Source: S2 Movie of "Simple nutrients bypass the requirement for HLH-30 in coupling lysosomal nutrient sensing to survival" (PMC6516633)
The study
The authors starve C. elegans larvae, feed them again, and test what the transcription factor HLH-30 (the worm counterpart of mammalian MiT/TFE factors such as TFEB) and different foods do to survival. Worms are scored by eye as alive if they show spontaneous movement.

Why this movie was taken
It belongs to a set showing wild-type and hlh-30 mutant worms after starvation and after refeeding. This one shows wild-type worms (Bristol N2). They hatched in M9 salt solution without food, were starved for 33 hours at the first larval stage (L1), then placed for 48 hours on an agar (NGM) dish seeded with E. coli OP50 bacteria, at 20 °C in the strain's standard culture. Single panel, transmitted-light view through a Leica M80 stereo microscope with a 1.25× objective and an IC80 HD camera; no fluorescent marker, so colours carry no reporter information. About 434 frames, 720 × 480 pixels. No clock or scale bar is printed; frame interval and scale are not stated.

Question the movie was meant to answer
Do wild-type worms show spontaneous movement after this starvation and refeeding, and if so, what kind?

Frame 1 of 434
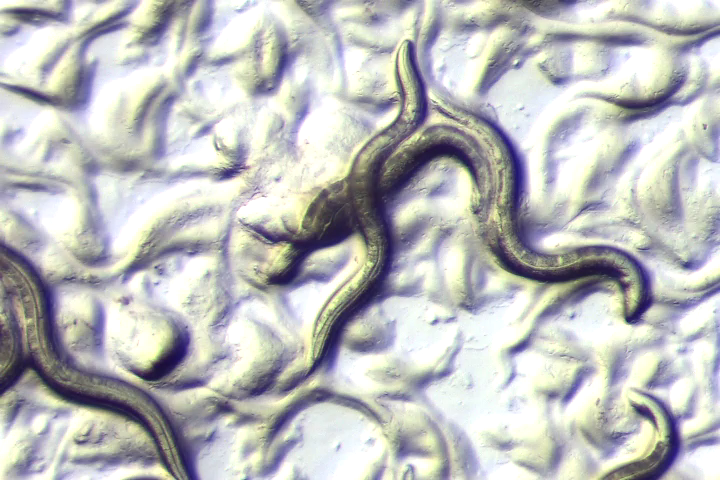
These wild-type larvae hatched without food and were held in L1 arrest, a state in which, from other work, development pauses and stored fat and autophagy keep cells alive, with HLH-30 switching on lysosomal and lipid-breakdown genes. On return to food, the pharynx pumps in and grinds bacteria, the intestine absorbs them, and growth resumes. Crawling is the readout of survival: motor neurons excite body-wall muscle on one side while inhibiting the opposite side, and the resulting bends travel along the body and push against the surface. The movie tests whether worms with intact HLH-30 still do this unprompted after 33 hours of starvation and 48 hours of refeeding.

The worms look well recovered. In the centre, one worm crosses a thick arched worm, and a third, the long worm, lies along the outer side of that arch. Their bodies are about four times as long as the starved L1s in the authors' companion movie, which is stated to be at the same magnification, so they have grown since refeeding; late larvae or young adults are likely. Their dark, granular interior probably reflects a refilled, nutrient-storing intestine. They hold smooth alternating bends, as crawling worms do, rather than the straight, rigid posture common in dead ones. The lawn is furrowed with body-wide curving grooves, probably tracks of earlier crawling. One frame cannot show movement, so posture and tracks only predict it.

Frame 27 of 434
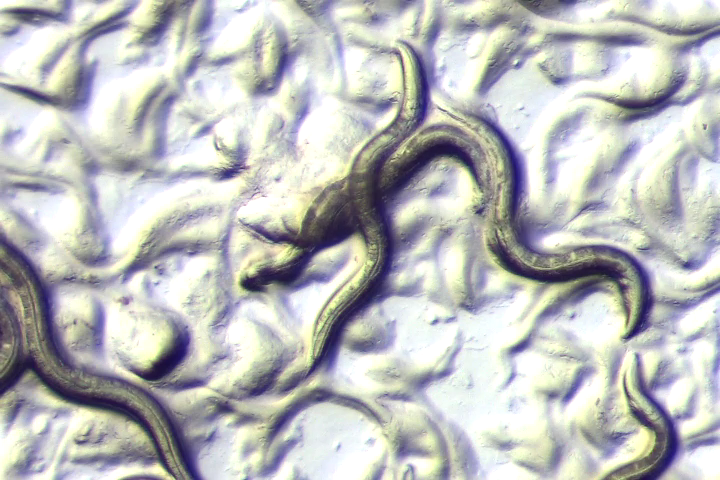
The question already has a first answer: these worms move without visible prodding, with heads and trunks both taking part. The crossing worm swings its upper end sideways while its mid-body and tapered lower end hold still, so only its neck is active. The arched worm pushes its end left of the crossing outward, and its trunk slides the same way by about half a body width. The long worm uncurls its hooked lower end while its thin upper end starts to follow, and the lower-right worm extends its pale tip toward it as its dark gut advances. The long trunk at the left edge slips along its own curve by about half a width. The lower-right worm's pale, gut-free end fits a head, where the pharynx lies ahead of the intestine.

In other work, head motor neurons such as SMDD bend the head [PMC6010301], so a worm can probe bacteria without travelling, as the crossing worm does. The others combine probing with travel of a body width or less. That suggests dwelling, a food-associated state of slow forward and backward movement favoured by serotonin [PMC8660023], although crowding could also keep the moves short. The activity argues against death or paralysis, but no worm has yet made a sustained crawl.

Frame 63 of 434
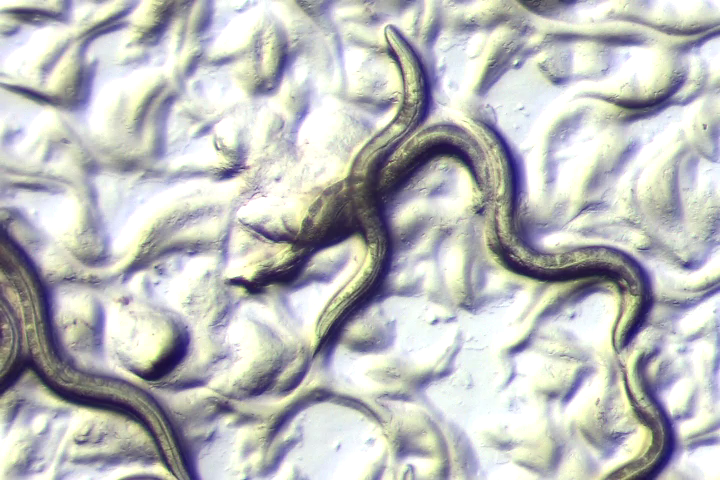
Slow forward travel now joins the head movements in at least three worms, so the motor circuit is driving trunks as well. The long worm's whip-like tail slides along its arched neighbour by roughly half a body width, while its blunter front end pushes toward the worm below. The crossing worm's lower tip also draws in as its upper end extends, after swinging one way and then back. The lower-right worm pushes its pale head forward with its gut following. This makes the leading ends probable heads. Trunks largely keep their curves because each segment follows the path of the one ahead, as expected when stretch-sensitive motor neurons pass bends tailward. The left-edge trunk slides back along its curve by about as much as it had just slipped, and the arched worm's trunk comes to rest with only its tip still reaching.

As the long worm's front nears its neighbour, that worm's tip bends aside. Nose-touch neurons trigger head withdrawal in other work, but ordinary foraging could explain this. The short advance still fits dwelling on food, and weakens the idea that neighbours are blocking these worms.

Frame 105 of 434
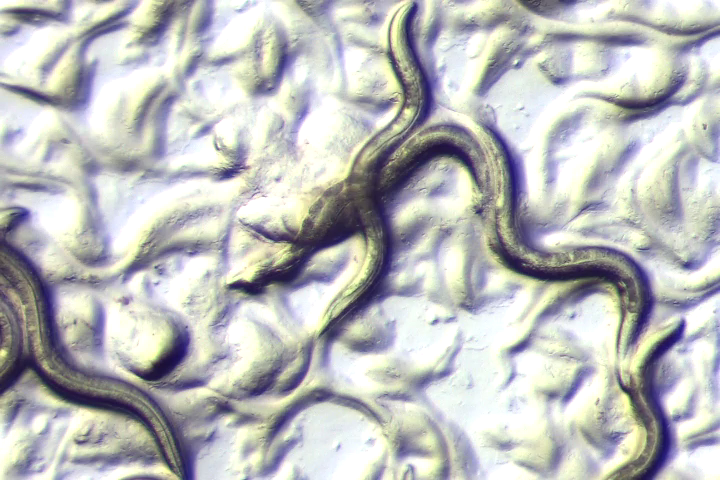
The crossing worm is still crawling slowly forward, by around two-thirds of a body width, so its trunk motor circuit keeps working rather than firing in one brief burst. Its upper end advances before bending aside, and its tapered lower tip draws in behind. The body slides through nearly the same bends, as expected if the forward-driving B-type motor neurons relay each bend to the segment behind.

The long worm also keeps advancing, more slowly. Its gut ends well short of its lower tip, leaving a pale stretch as long as the lower-right worm's head, so this leading end is probably the head with its pharynx. The nose slides onto the lower-right worm's neck and hooks against it, while the thin tail follows along the arch.

The lower-right worm pushes its own blunt head out past that nose and swings it outward, foraging or steering around the obstacle. At the left edge, a trunk moves forward by half a width and an exposed tip hooks. The arched worm rests. Head-to-head contact has set off no rapid escape, which fits dwelling on food.

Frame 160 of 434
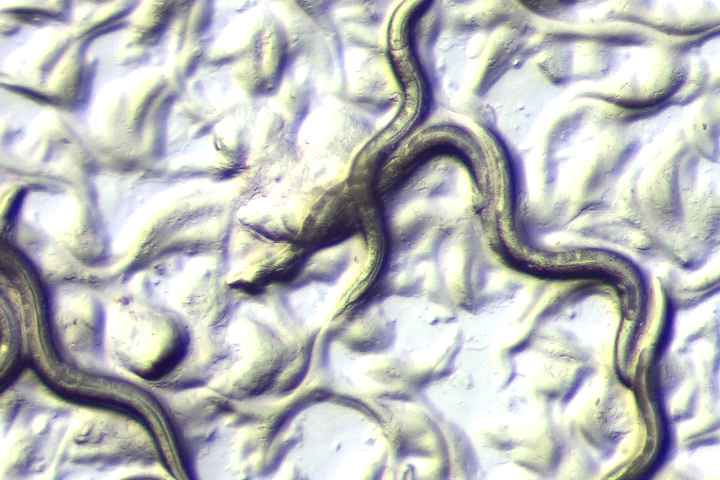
The lower-right worm first travels, then turns back. Its blunt head swings inward from its outward reach, curls against the long worm's neck, then straightens and lies alongside it, while the front of its dark gut advances by about a body width. Near the end of this interval the gut starts to slip back by roughly half that distance. Gut and head move together, so this is whole-body crawling with head probing on top, and a reversal is probably beginning. It could be foraging or following a neighbour's edge by touch. The long worm's trunk almost pauses beside it, although its head and gut front still creep forward.

The crossing worm keeps crawling slowly forward. Its head leaves the view and its tail draws in, exposing a groove that supports my reading of the furrows as tracks. At the left edge a tip unhooks and extends, yet the long trunk there slides back by about half a width before resuming its advance. The arched worm stays at rest. Activity therefore differs between animals sharing the same food, as expected if each brain sets its own crawling and dwelling bouts.

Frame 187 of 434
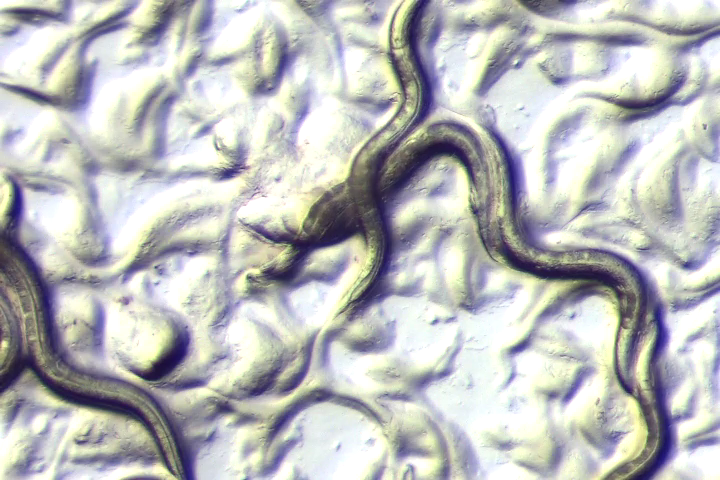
The lower-right worm is now in a clear reversal: its blunt head and the front of its dark gut slide steadily backward along the long worm's neck by a body width or slightly more. Gut and tip move together, so the trunk is being driven and not just the neck. In other work, AVA command interneurons drive A-type motor neurons to reverse the body wave [PMC5780044]. The long worm's head lies against it and creeps forward meanwhile, so touch could contribute, or the reversal could be spontaneous.

The arched worm ends its long rest by backing up too. Its front end left of the crossing draws in, its trunk slides by about half a body width, and its tail pushes out along the long worm's side at the foot of the arch. Both ends shifting in the same direction make this a whole-body reversal.

The crossing worm has largely paused, while the left-edge worm swings a now rounded tip and its trunk edges forward. In other work, slow forward and backward movement of this kind characterises dwelling on food [PMC8660023].

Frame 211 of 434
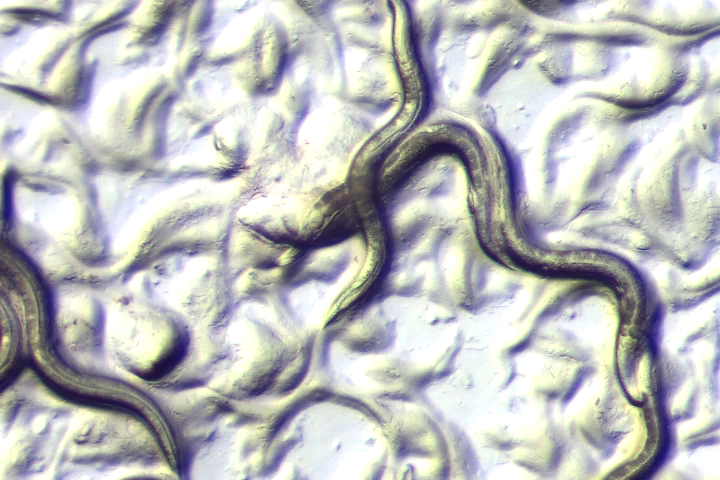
Two worms are now reversing with their whole bodies. The arched worm keeps backing: its front end draws in toward the crossing, the front of its gut retreats with it, leaving a pale stretch that fits a head, and its tail slides farther along the long worm's side. Opposite ends moving the same way, with the trunk bends nearly preserved, point to the reversal circuit driving the body.

The crossing worm ends its pause with a quicker, brief reversal of over half a body width. Its gut slides down its track, its tail tip extends, and a narrower part of its front body comes into view before it stops again. Contact at the crossing could couple the two worms, by touch or by drag, but chance timing is equally possible.

The long worm still creeps forward, its head sliding along the lower-right worm, whose own retreat has nearly stopped. The left-edge trunk moves forward by half a width while its tip swings almost out of view. Short, unhurried reversals still fit dwelling on food better than an escape response.

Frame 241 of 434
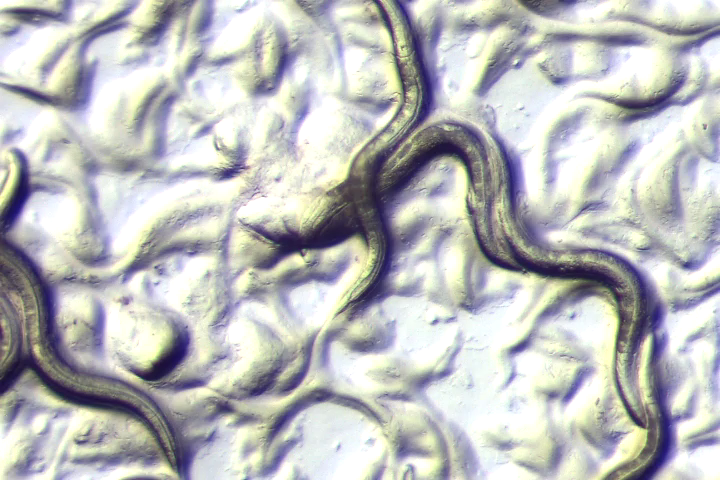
The animals are now in different motor states, as expected if each worm's own command circuit sets its direction. The crossing worm has switched from its reversal back to forward crawling: its tail tip draws in along its track while a thicker part of its body moves up past the crossing. In other work, AVB interneurons support forward movement through B-type motor neurons and AVA supports reversal through A-type [PMC5780044].

The arched worm keeps reversing until near the end of this interval, having backed by rather more than a body width since its rest. Its pale head draws in almost to the edge of its own body, then swings across to point back toward the crossing worm. The opposite directions weaken my idea that the crossing couples the two worms.

The long worm speeds up slightly, its head and gut front advancing along the lower-right worm. That worm slips back a little and its pale head emerges on the outer side, by bending its neck or being displaced.

The left-edge worm steadily extends a pale, blunt tip, probably its head, while the trunks beside it stay still. This mix of spontaneous movements still fits dwelling.

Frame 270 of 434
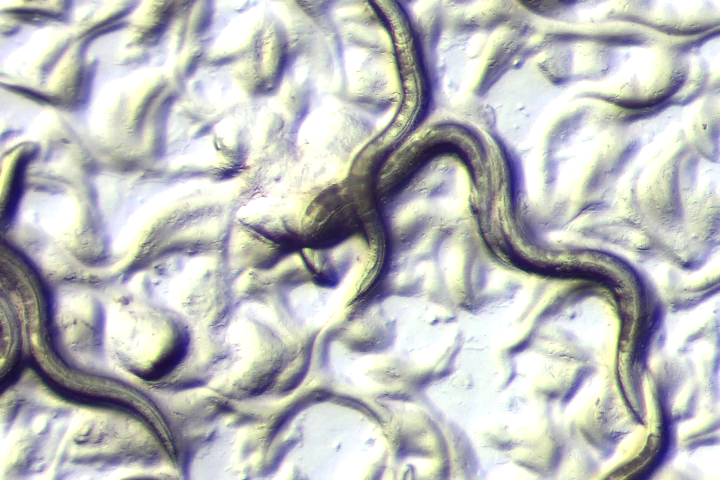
The arched worm has switched from reversal to a forward move in a new direction. Left of the crossing its head bends sharply under the body and pushes steadily back toward the crossing worm's tail, while its trunk slides forward by over half a body width and its tail draws back up the long worm's side. The turning tip can be followed continuously from the head that had just drawn in, so a hidden second worm is not needed to explain it. In other work, reversals often end in such turns, when head and neck motor neurons contract one side deeply and the worm leaves in a new direction.

The long worm's advance stops midway and gives way to a slight backward slip. Beside its head, the lower-right worm retreats more strongly, its pale head sliding back by nearly a body width with its gut withdrawing too. The two heads lie in contact, so each may be touching the other off, though neither move is fast.

The crossing worm keeps drawing its tail forward, and the left-edge worm extends and hooks its tip. Wild-type motor circuits thus still switch between several behaviours without prodding.

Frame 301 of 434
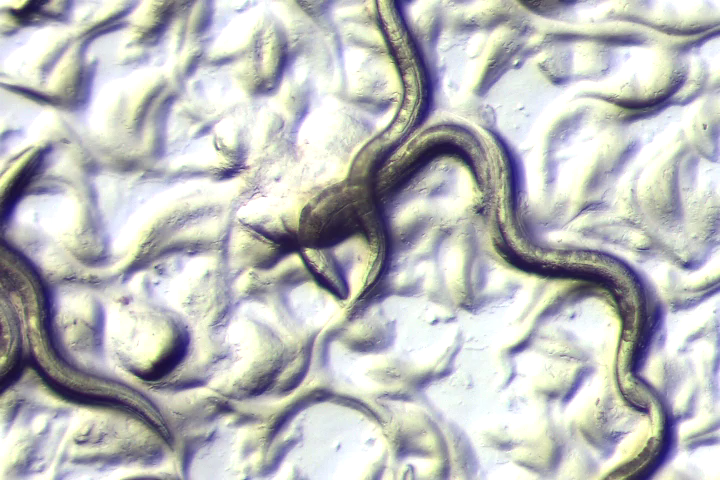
The arched worm's turn has become a sustained advance. Its head lengthens steadily and broadens as more of the neck follows, until it nearly reaches the crossing worm's tail. Its trunk slides forward by over half a body width and its tail withdraws up the side of the long worm, so the whole body is following the turned head. In other work, B-type motor neurons drive the trunk in forward crawling.

The long worm completes a short backward slip of about a third of a body width and then stops. As it backs, the lower-right worm, whose own retreat has ended, curls its pale head sideways across the long worm's head, so that the two are hard to separate. This is a neck bend on a still trunk, and contact between the heads may have prompted either move.

The left-edge worm unhooks its tip and swings it outward while its trunk edges forward and a tail below it draws in, as one crawling animal would. The crossing worm barely advances, and another worm's end appears at the upper-left corner. Reorientation and slow crawling remain unprompted.

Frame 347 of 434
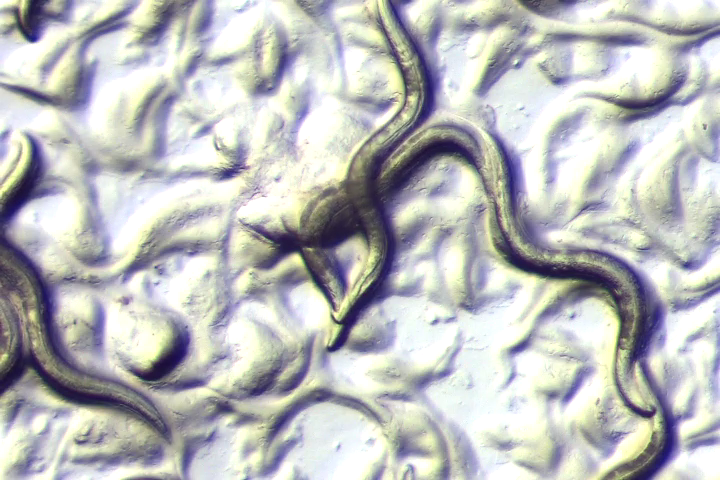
The crossing worm has switched back into reverse after a last short advance: the gut in its front body slides down by about a body width, and its tail tip extends along its track. The whole trunk is backing up rather than just the tail bending. In other work, touch near the tail activates PLM neurons and drives worms forward. Backing onto the contact argues against a tail-touch escape and fits a spontaneous reversal through A-type motor neurons.

The arched worm keeps crawling along its new heading. Its head meets the crossing worm's tail, passes beneath it and emerges as a dark tip on the far side, while its trunk and tail follow by more than half a body width.

The lower-right worm folds its head across the long worm's head and then lets it slip clear. As it does so, the long worm shifts abruptly forward by a small step, which may be a release from that hold or its own forward drive.

The left-edge worm swings its tip inward, and another worm's end pushes in near the upper-left corner, adding to the evidence of unprompted movement.

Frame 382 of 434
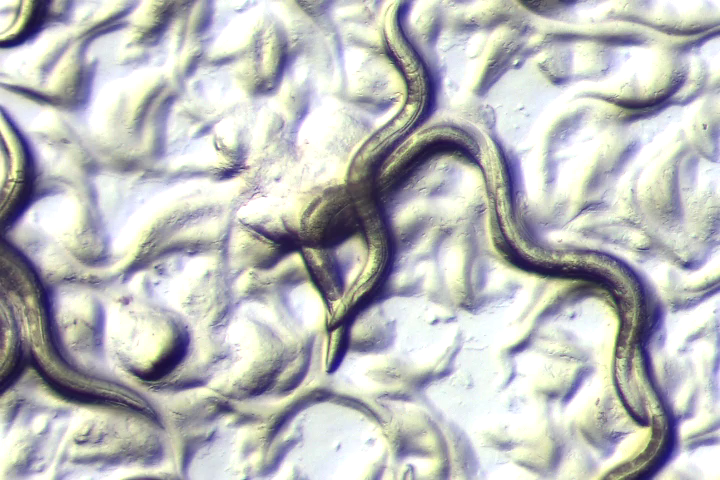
The left-edge worm has turned tip movements into forward travel. Its blunt head slides up and out of view, followed by a thicker stretch of body, and a small dark mark inside that stretch shifts the same way. The trunk below and the tail behind it draw forward by a similar amount, so one animal's B-type motor neurons are probably driving the whole body.

The crossing worm finishes its reversal and comes to rest: a narrower front section is in view and bends, while its tail tip stops extending. The arched worm's head keeps lengthening beyond that tail, at first steadily and then hardly at all, as its trunk slows, so its advance after the turn is winding down.

The long worm's head straightens along the lower-right worm as its trunk creeps forward again. The lower-right worm bends its neck across that head and then moves forward too, its gut advancing by about half a body width. A curved body also enters at the upper-left corner. Unprompted movement is still shared among several animals.

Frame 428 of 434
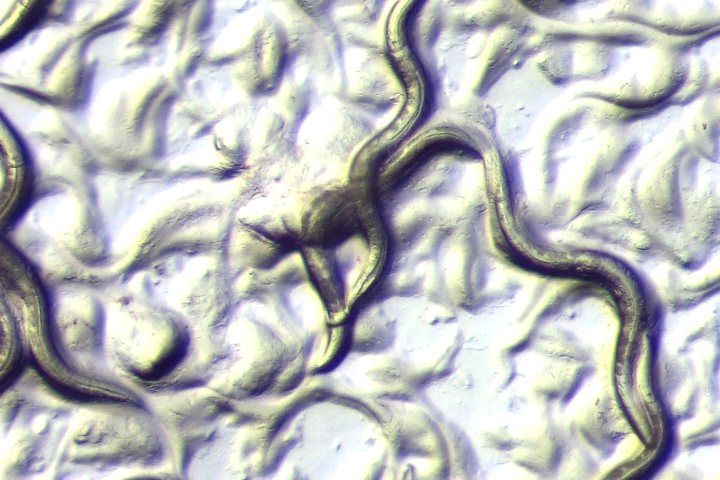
The lower-right worm is crawling forward and probing with its neck muscles. Its pale, blunt head emerges from behind the long worm's head, hooks outward, then straightens and folds back alongside, while the front of its gut advances by up to a body width. The long worm's head curls slightly and then extends the other way along that neighbour as its trunk moves forward by about a third of a body width. The two worms therefore slide past each other head first without either withdrawing.

The crossing worm has returned to forward crawling: its gut moves up its track by over half a body width as its pointed tail draws in slightly. The arched worm's head, lying beyond that tail, bends sideways while its trunk barely moves, so it has gone from travel back to local probing.

At the left edge a tail draws in as the trunk advances by half a width, while more body enters at the upper-left corner. These refed wild-type worms clearly move spontaneously, with slow crawling, short reversals and head probing consistent with dwelling. Without mutants in view, HLH-30's contribution remains untested.

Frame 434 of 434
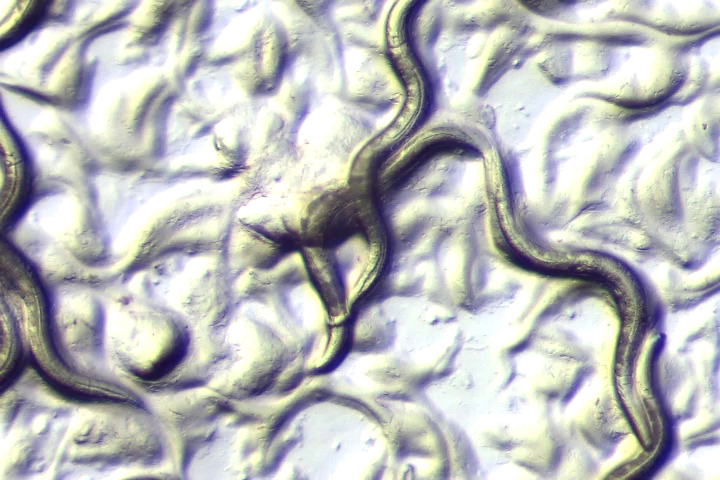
The lower-right worm keeps probing with its neck muscles up to the end. Its pale head was pressed against the long worm, and over these few frames its tip peels slightly outward until a narrow gap and a distinct blunt end appear. The front of its gut and the long worm's head hardly shift, so this is mostly local neck bending rather than crawling, probably the next half-swing of foraging.

The other trunks almost hold position. The arched worm's head, below the crossing, may bend a little farther. Such brief stillness beside an active head fits dwelling, and this interval is too short to call it a lasting pause.

Across the movie, several refed wild-type worms meet the survival criterion through unprompted head swings, slow crawling and short reversals. Their motor circuits and muscles work after starvation, but this movie alone cannot show that HLH-30 is required.

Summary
Refed wild-type worms crawl when motor neurons alternately contract opposite body-wall muscles; from other work, B-type neurons drive forward waves, A-type neurons reverse waves [PMC5780044], and head neurons bend the neck partly independently. Their bodies are about four times as long as starved L1s in the authors' companion movie at the stated same magnification, and their guts are dark, so feeding and growth have resumed. Times are frame numbers, as no interval is given.

The crossing worm swung its head (1–27), crawled forward by about two body widths (27–181), reversed briefly (185–201), crawled forward (to 321), reversed by over a body width (to 369) and went forward again.

The arched worm reached forward (1–45), rested (to 160), reversed by over a body width (160–236), then bent its head sharply back and crawled off in the new direction, passing under the crossing worm's tail (240–382).

The long worm, lying along the arch's outer side, crept forward by about two body widths overall, with one short backward slip (251–285). The long pale stretch ahead of its gut, its probing and its thin trailing end mark its lower end as the probable head.

The lower-right worm advanced (1–141), reversed (141–200 and 241–280), curled its head across the long worm's, and advanced again (to 434). The left-edge worm slid back and forth, then moved steadily forward (153–428).

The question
Yes: several refed wild-type worms move without visible prodding. The movie answers this clearly for these animals. They show head swings, slow forward crawling, short reversals and, in the arched worm, a reversal followed by a turn and an advance. Trunk and gut move with the ends, so this is body movement and not only neck bending. It is slow and local, consistent with dwelling on food, although crowding could contribute and unknown frame timing prevents measuring speed. The few worms shown cannot give a survival rate, and without mutant or never-starved worms this movie cannot show HLH-30's role or complete recovery.

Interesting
1. Movement alone may not mark recovery; growth may tell more. In the companion movies, starved wild-type and *hlh-30* mutant L1s both still move. After refeeding on OP50 the wild type has grown about fourfold, while the few mutants shown stay L1-sized and motionless. This suggests that mutants fail on refeeding, but one field each cannot establish it, and stillness alone does not prove death. Following single worms of both genotypes through refeeding, with length, pumping and a touch test, would settle when and how they fail.

2. The lower-right worm and the long worm meet head to head and slide past each other with only slow retreats. They may tolerate gentle touch while feeding, or may simply be crowded. The contact is clear, the cause uncertain. Varying worm density and comparing touch-defective *mec-4* and *npr-1* mutants would help separate these.

3. Neighbours on the same food change direction at different times, so internal state may set each animal's bouts. In other work, worms favour dwelling on rich food and after starvation, through serotonin [PMC8660023]; whether L1 starvation two days earlier still matters is a guess. Timed tracking against never-starved siblings, with serotonin-deficient *tph-1* mutants, would test it.

